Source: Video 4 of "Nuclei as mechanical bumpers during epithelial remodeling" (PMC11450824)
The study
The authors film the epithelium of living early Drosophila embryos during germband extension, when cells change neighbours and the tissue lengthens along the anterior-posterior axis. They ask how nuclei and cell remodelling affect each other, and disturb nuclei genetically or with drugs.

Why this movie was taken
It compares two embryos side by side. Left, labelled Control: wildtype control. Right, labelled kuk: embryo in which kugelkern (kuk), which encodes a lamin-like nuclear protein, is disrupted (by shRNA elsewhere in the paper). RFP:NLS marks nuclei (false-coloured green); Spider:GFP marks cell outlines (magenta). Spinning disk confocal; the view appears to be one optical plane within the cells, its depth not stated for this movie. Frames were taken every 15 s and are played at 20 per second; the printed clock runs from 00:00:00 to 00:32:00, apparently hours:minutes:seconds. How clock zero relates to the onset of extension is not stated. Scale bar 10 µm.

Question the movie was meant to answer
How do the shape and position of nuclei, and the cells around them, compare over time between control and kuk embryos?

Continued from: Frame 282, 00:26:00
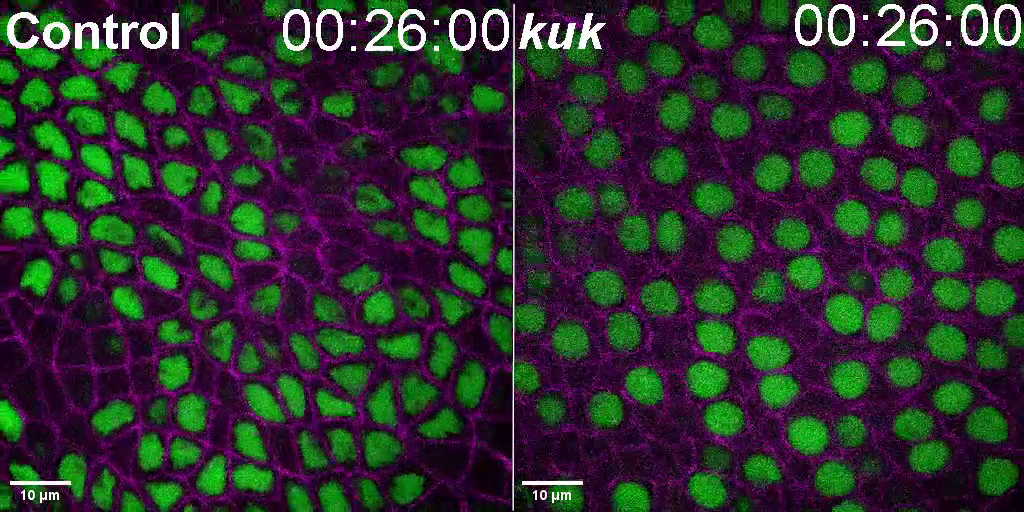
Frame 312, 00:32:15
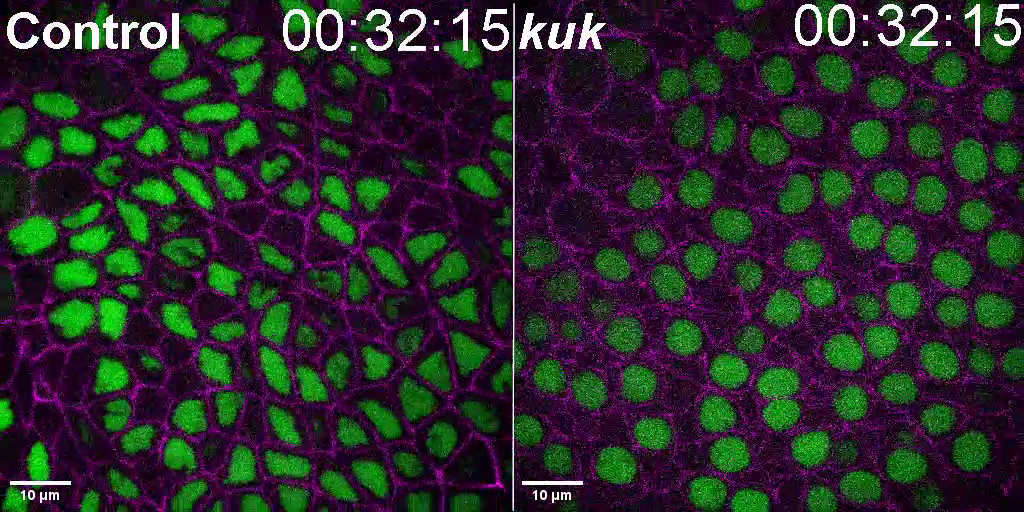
Mitotic entry probably spreads cell by cell in both tissues, and this replay sharpens its order without adding independent evidence. In the kuk cluster, one cell loses its nuclear profile by about 28 minutes and others follow; the latest still holds a broad, blurred NLS disc. In control, two nuclei near the left edge dim around 30 minutes; within a minute or two their NLS is faint and diffuse, and their cells look larger and rounder. That order fits envelope breakdown better than simple depth exit, though no chromosomes are visible.

Neighbouring control nuclei already narrow by 29 to 30 minutes, so these rounding cells cannot have started that reshaping, but may add to it.

A faint control nucleus in the empty lower-left group strengthens to near full size, so control depth shifts also reverse. In kuk, the mid-tissue exchange is gradual, the paired profiles matching at about 31 minutes, while a nearby cluster keeps its neighbours.

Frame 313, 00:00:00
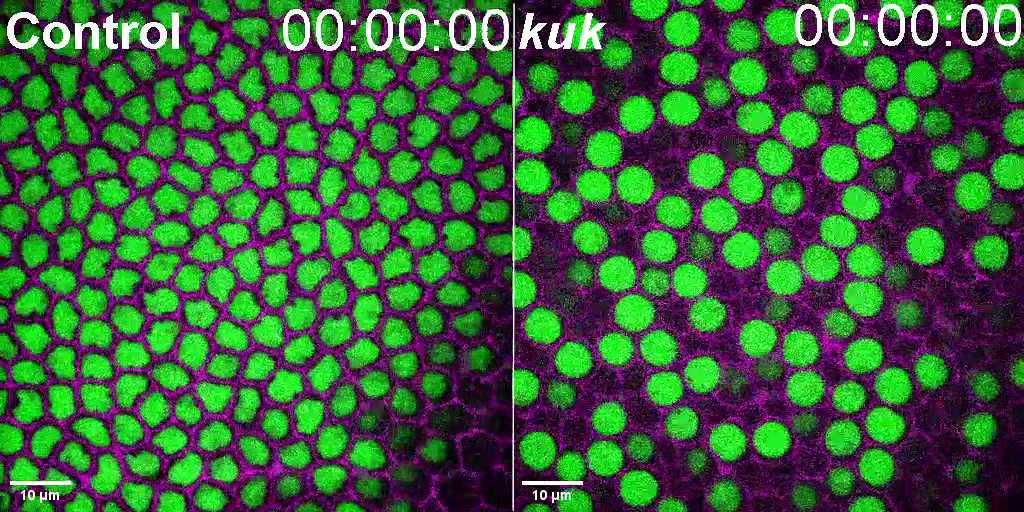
The tissue has not changed state: the movie has started over, so this jump is not a biological event and adds no independent evidence.

The return to the starting state does sharpen the packing argument. Cells in both tissues average about 34 µm² in section, which puts control neighbours about 6.5 µm apart. Control nuclei, roughly 5 µm across at this level, leave room for cytoplasm and membranes. Full-width kuk nuclei are slightly over 6 µm, nearly the whole spacing, so they cannot all fit side by side and some must lie above or below. The kuk outlines show how this is solved: cells holding a nucleus are about twice as broad here as cells without one, so wide and narrow sections interlock at different depths. The same study's reconstructions of other embryos explain the difference in width, with control nuclei about 13 to 15 µm tall and slender and kuk nuclei about 10 to 12 µm tall and broader.

Neither tissue starts with the enlarged, rounded cells and diffuse NLS seen near the end, which supports reading those as late, probably mitotic, changes.

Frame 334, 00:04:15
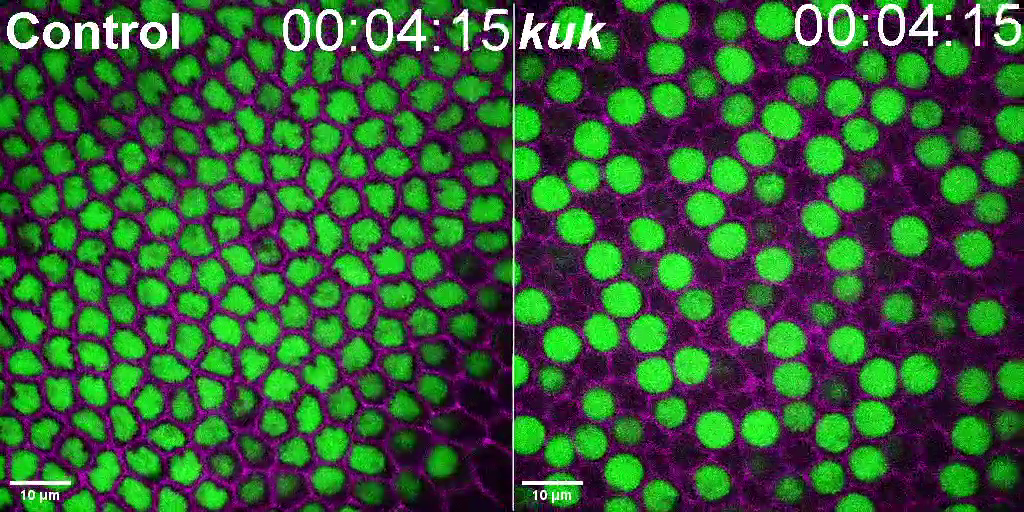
Kuk nuclei both leave and enter this level, but mainly in different parts of the sheet; this is the same interval again, so it is not new evidence. Exits dominate mid-tissue; toward the right margin, one almost invisible nucleus widens steadily to nearly full size over four minutes, and several dim ones near it broaden. Because these entries cluster, tilt or flow probably contributes. The mid-tissue exits are harder to explain that way, because full-sized discs persist around them.

The cells' own outlines show what happens to the space. Of the mid-tissue nuclei that nearly vanish, two leave cells of about 45 µm² that have lost only around 15 to 20% of their area as their profiles disappear; a third cell narrows further. Narrowing at this level therefore does not clearly come first and push the nucleus out; the nucleus more likely holds its cell wide, and the cell starts to close as it goes. Cells with persistent nuclei keep their size.

Control nuclei stay notched, with only isolated cells dimming.

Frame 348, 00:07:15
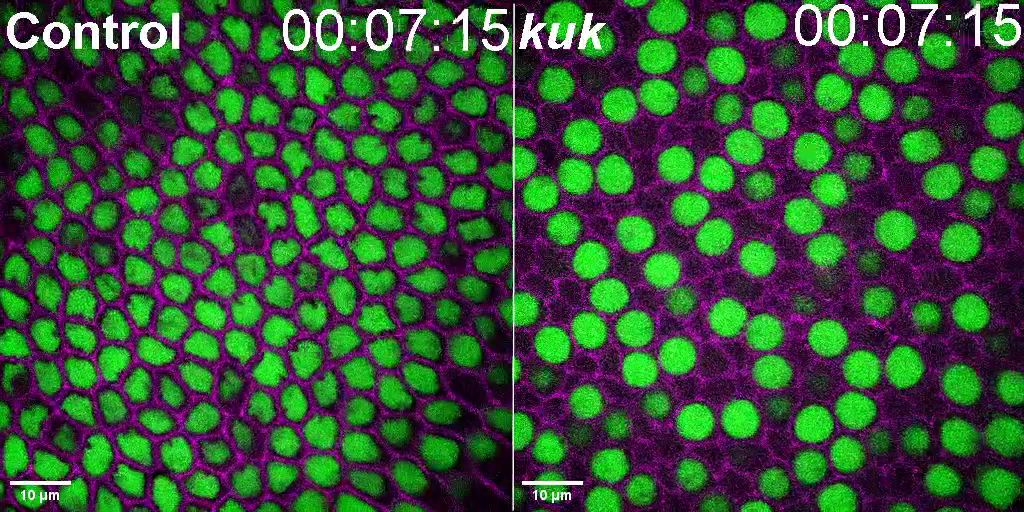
In kuk, nuclei leave this level before their cells have closed; this is the same interval replayed, so it is not new evidence. One mid-tissue nucleus steadily loses width and brightness from start to finish, yet the full-sized nuclei flanking it stay roughly 12 µm apart. Cells whose nuclei left by about four minutes, in contrast, have by now narrowed to roughly half their original area, while cells with full nuclei keep theirs. This argues against narrowing at this level squeezing nuclei out, and suggests that the nucleus props its cell open and neighbours take up the space afterwards. Crowding above or below, or cytoskeletal forces along the apical-basal axis, may move the nuclei instead.

The near-neighbour exchange is incomplete: the leaving nucleus is almost gone by 6:45, but the profile that appears beside it from about 5:45 is still small and faint.

Control nuclei fade at the upper left as others strengthen at the lower right, consistent with tilt or flow. The isolated dim mid-tissue cells beside bright, slightly more oval nuclei still fit individual depth changes.

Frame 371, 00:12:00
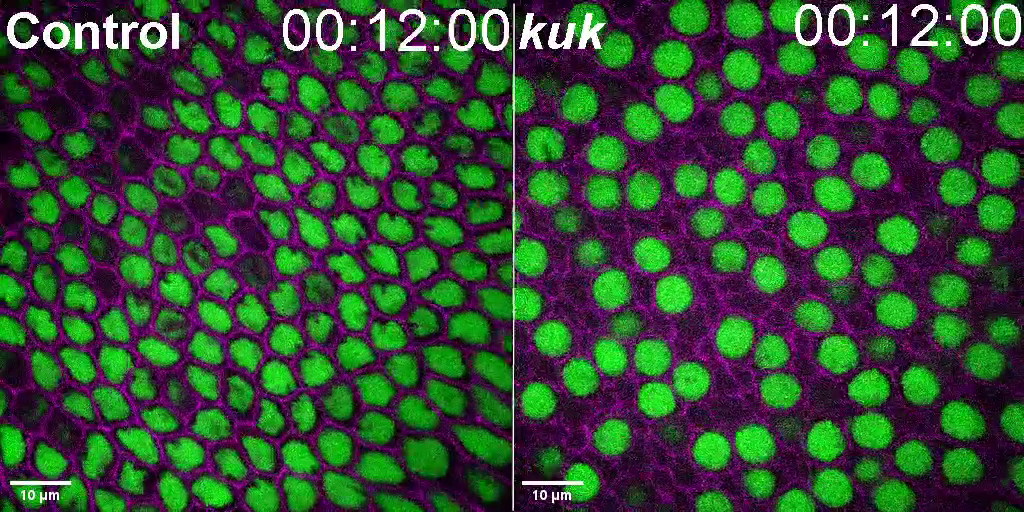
The kuk sheet is already beginning to extend in this interval. Nuclei far apart along one axis separate by about 6%, while those along the perpendicular axis close up by about 3%. This is a replay, so not independent evidence.

Convergence is still too weak to explain why particular nuclei leave. The cell around the tightly flanked nucleus keeps its area, about 45 to 48 µm², until roughly 10 minutes and narrows only as the nuclear profile itself shrinks. Many nuclei under the same strain stay put, and cells that nuclei enter elsewhere widen as the profile grows. So the nucleus appears to set its cell's width at this level, and crowding at other depths or cytoskeletal forces probably decide where it sits. The neighbouring four-nucleus cluster remains in plane and keeps its arrangement.

Control nuclei become more oval with their cells as the tissue stretches along the same axis, while the nucleus-poor patch grows. Many look smoother around 9:30 to 10:15, then notched again, probably because of slight defocus rather than reversible unfolding.

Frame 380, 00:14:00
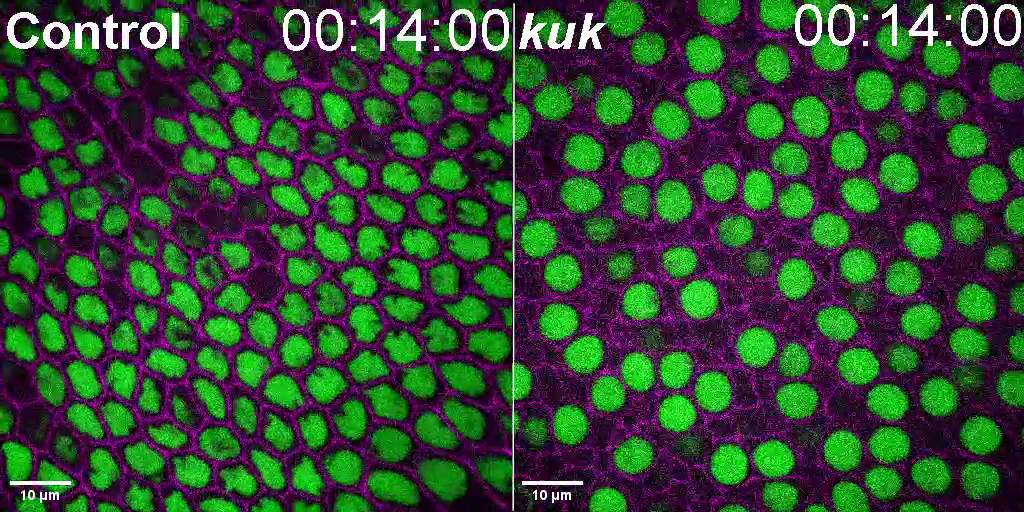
Kuk nuclei leave this level even where their neighbours are not closing in, while the most visibly tightened group stays put. This replay adds no independent evidence. In mid-tissue, the top nucleus of a three-nucleus group stays broad until about 13:15, then shrinks quickly, although the full-sized pair beneath it remains roughly 10 µm apart. Nearby, a moderately wide nucleus fades almost completely between flanking nuclei whose spacing also barely changes. Meanwhile the five-nucleus cluster narrows by about 5%, and its upper pair draws closer, yet all five remain in plane.

This weakens my earlier suggestion that convergence at this level pushes nuclei out. Here it probably mainly tightens packing and flattens nuclei slightly, leaving crowding at other depths, cytoskeletal forces or a slight tilt to explain the exits.

Control nuclei remain notched or oval within their cells. The nucleus-poor patch extends, but a bright nucleus persists between empty cells in mid-tissue, so uneven depth still fits better than tilt alone.

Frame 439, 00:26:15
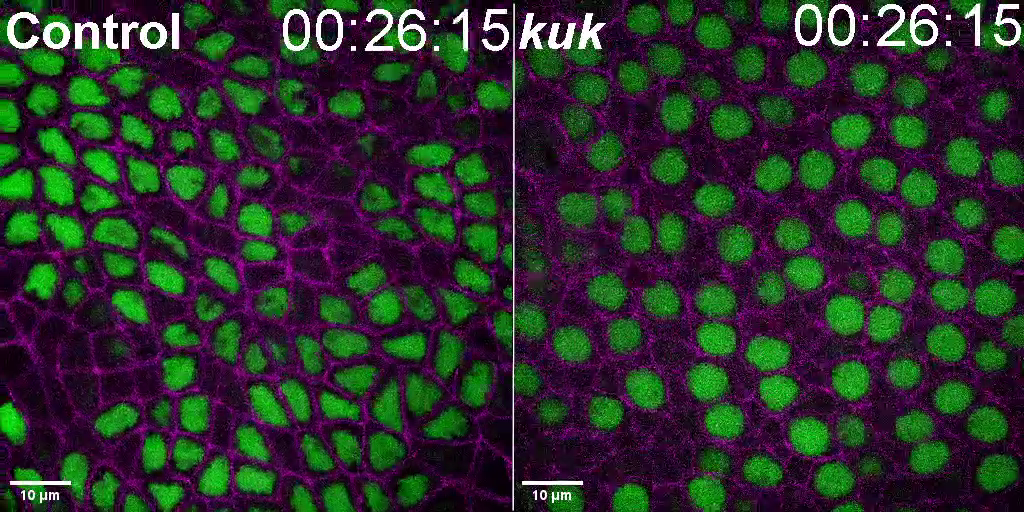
Both sheets converge and extend steadily through this interval, and in control the neighbour exchanges behind it can be followed; this replay adds no independent evidence. Kuk nuclei close up by roughly 18% along one axis and separate by about 26% along the other between 13:45 and 20:00, then change by another 15% and 22% by 26:00, although the sheet's bulk drift slows after about 19 minutes. Control extends at least as strongly. In control, a junction shrinks to a four-way meeting and a new one grows across it within about 10 minutes, and the cells driven apart separate along the lengthening axis. Control nuclei stay elongated mostly across that axis, so exchange rather than cell stretching probably carries the extension. Comparable exchanges could not be traced in kuk.

Kuk nuclear depth does not simply follow strain. Several nuclei shrink or fade by 18 minutes, and one almost disappears, then partly recovers by about 21 minutes while convergence continues. Returning nuclei end up stacked, some flattened.

Control nuclei become angular within increasingly irregular cells, while nucleus-free groups spread.

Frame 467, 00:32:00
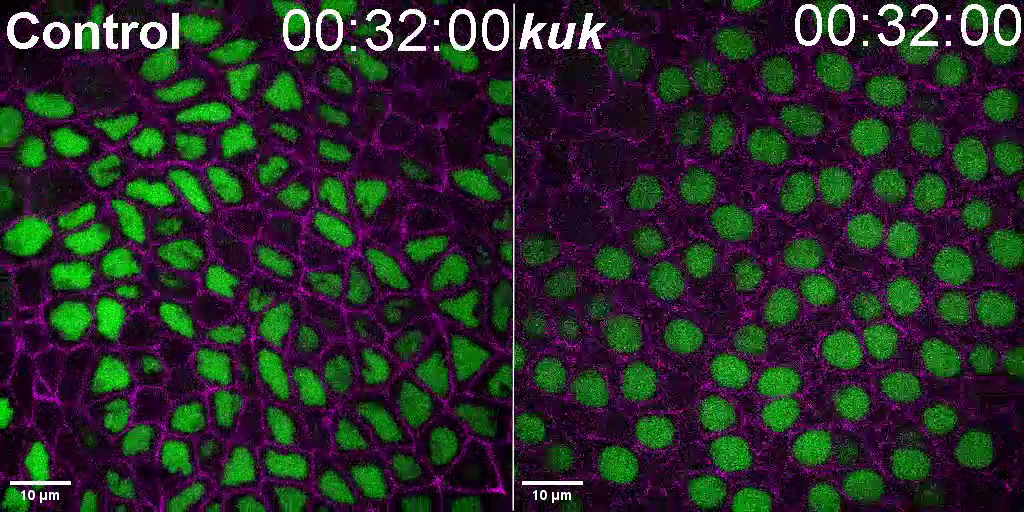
Mitotic entry probably removes nuclear signal faster than depth shifts do; this is a replay, so not independent evidence. Near the left edge of the control, one bright nucleus becomes faint, diffuse NLS between 30:15 and 31:00, in a cell that soon looks enlarged. A nearby nucleus instead shrinks and hollows over two to three minutes while its profile stays compact, as depth exit or infolding would produce. The abrupt, diffuse loss therefore fits envelope breakdown better, though chromosomes are not visible. At the border of the empty lower-left group, a second faint control nucleus widens to full size by about 29 minutes beside a full neighbour, so depth entry continues too.

Extension slows in kuk but does not stop: nuclei close up by about 11% along one axis and separate by about 8% across it. Control still changes by about 20% and 26%. Kuk nuclei beside the rounded cluster move about 6 µm away from it, but nuclei far from it drift the same way; only about 2 to 3 µm remains after allowing for that flow, so mitotic enlargement may contribute modestly. Most kuk nuclei remain round despite this tightening.

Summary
The germband epithelium is a single sheet of tall cells, each with one nucleus nearly as wide as the cell, so remodelling requires nuclei to deform or sit at different depths.

At 00:00, lobed control nuclei occupy this plane in almost every cell outside one corner. The kuk nuclei are smooth, round and already staggered, and cells holding one are about twice as broad in section as cells without. From 00:00 to 14:00, individual kuk nuclei leave or enter the plane while neighbours stay full-sized, and vacated cells narrow with and after the departure. The control sheet first stretches along one axis, and by about 11:45 its nuclei have become oval along that axis.

Both sheets then converge and extend. In control, junctions shrink and new ones form between about 14 and 27 minutes. The kuk sheet extends steadily to about 26 minutes, then more slowly; no exchange could be traced there. Control nuclei become angular or narrow, and about half as many remain at this level by the end, while kuk nuclei stay mostly round. After about 27 minutes, some cells in both tissues probably enter mitosis.

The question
Largely answered for this plane. Control nuclei change from lobed (00:00) to oval (11:45) to angular or narrow (26:00, 32:00), with a typical length-to-width ratio rising from about 1.3 to 1.5; kuk nuclei go only from about 1.1 to 1.15. Control nuclei at this level fall from about 150 to 75, a late dispersal, whereas kuk nuclei are staggered from the start (about 80, falling to 70). Cells follow their nuclei: average section is the same at the start (about 34 µm²), but control cells are uniform and kuk cells are a mixture of broad and narrow. Control becomes more uneven later as its nuclei disperse. Kuk disruption therefore seems to bring staggering forward, limit deformation and make cell sections uneven.

One plane cannot show direction of movement, and tilt or flow contributes. The control tissue was stretched early and the kuk tissue hardly was, so nuclear strain was not matched then. One embryo per genotype cannot establish whether kuk disruption alters extension.

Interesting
Nuclei that prop cells open. Kuk cells stay wide until their nucleus leaves, then shrink to roughly half their section over several minutes, while cells that gain a nucleus widen. This favours the nucleus setting local cell width over neighbours squeezing it out. The sequence is clear in several cells; the cause is inferred. Volumetric imaging of cell shape through an exit would test it.

Reversible nuclear shuttling. Some kuk nuclei fade and return within minutes (about 14–24 minutes), and early exits imply roughly 0.7–1.6 µm per minute, similar to the 1.3 µm per minute peak of control nuclei, whose dispersal needs perinuclear microtubules (PMC12697561). Individual movement is fairly certain; whether microtubules drive it in kuk is a guess. Volumetric tracking with acute microtubule depolymerisation would test it.

Notched control nuclei. Control nuclei have notches, later C-shapes and dark-centred rims, whereas kuk nuclei are smooth. In cellularising embryos, microtubules help deform nuclei, so Kugelkern may provide spare envelope that such forces fold. The contrast is clear; the mechanism is a guess. Imaging envelope and microtubules, with acute depolymerisation, would test it.

Enlarged cells with diffuse NLS. A kuk cluster and a few control cells round up late. Nearby kuk nuclei move about 6 µm away, but most of that is general flow, leaving perhaps 2–3 µm for mitotic swelling. Mitosis is probable, pushing uncertain. Histone imaging, and blocking mitosis with *string* (Cdc25) loss, would separate these.

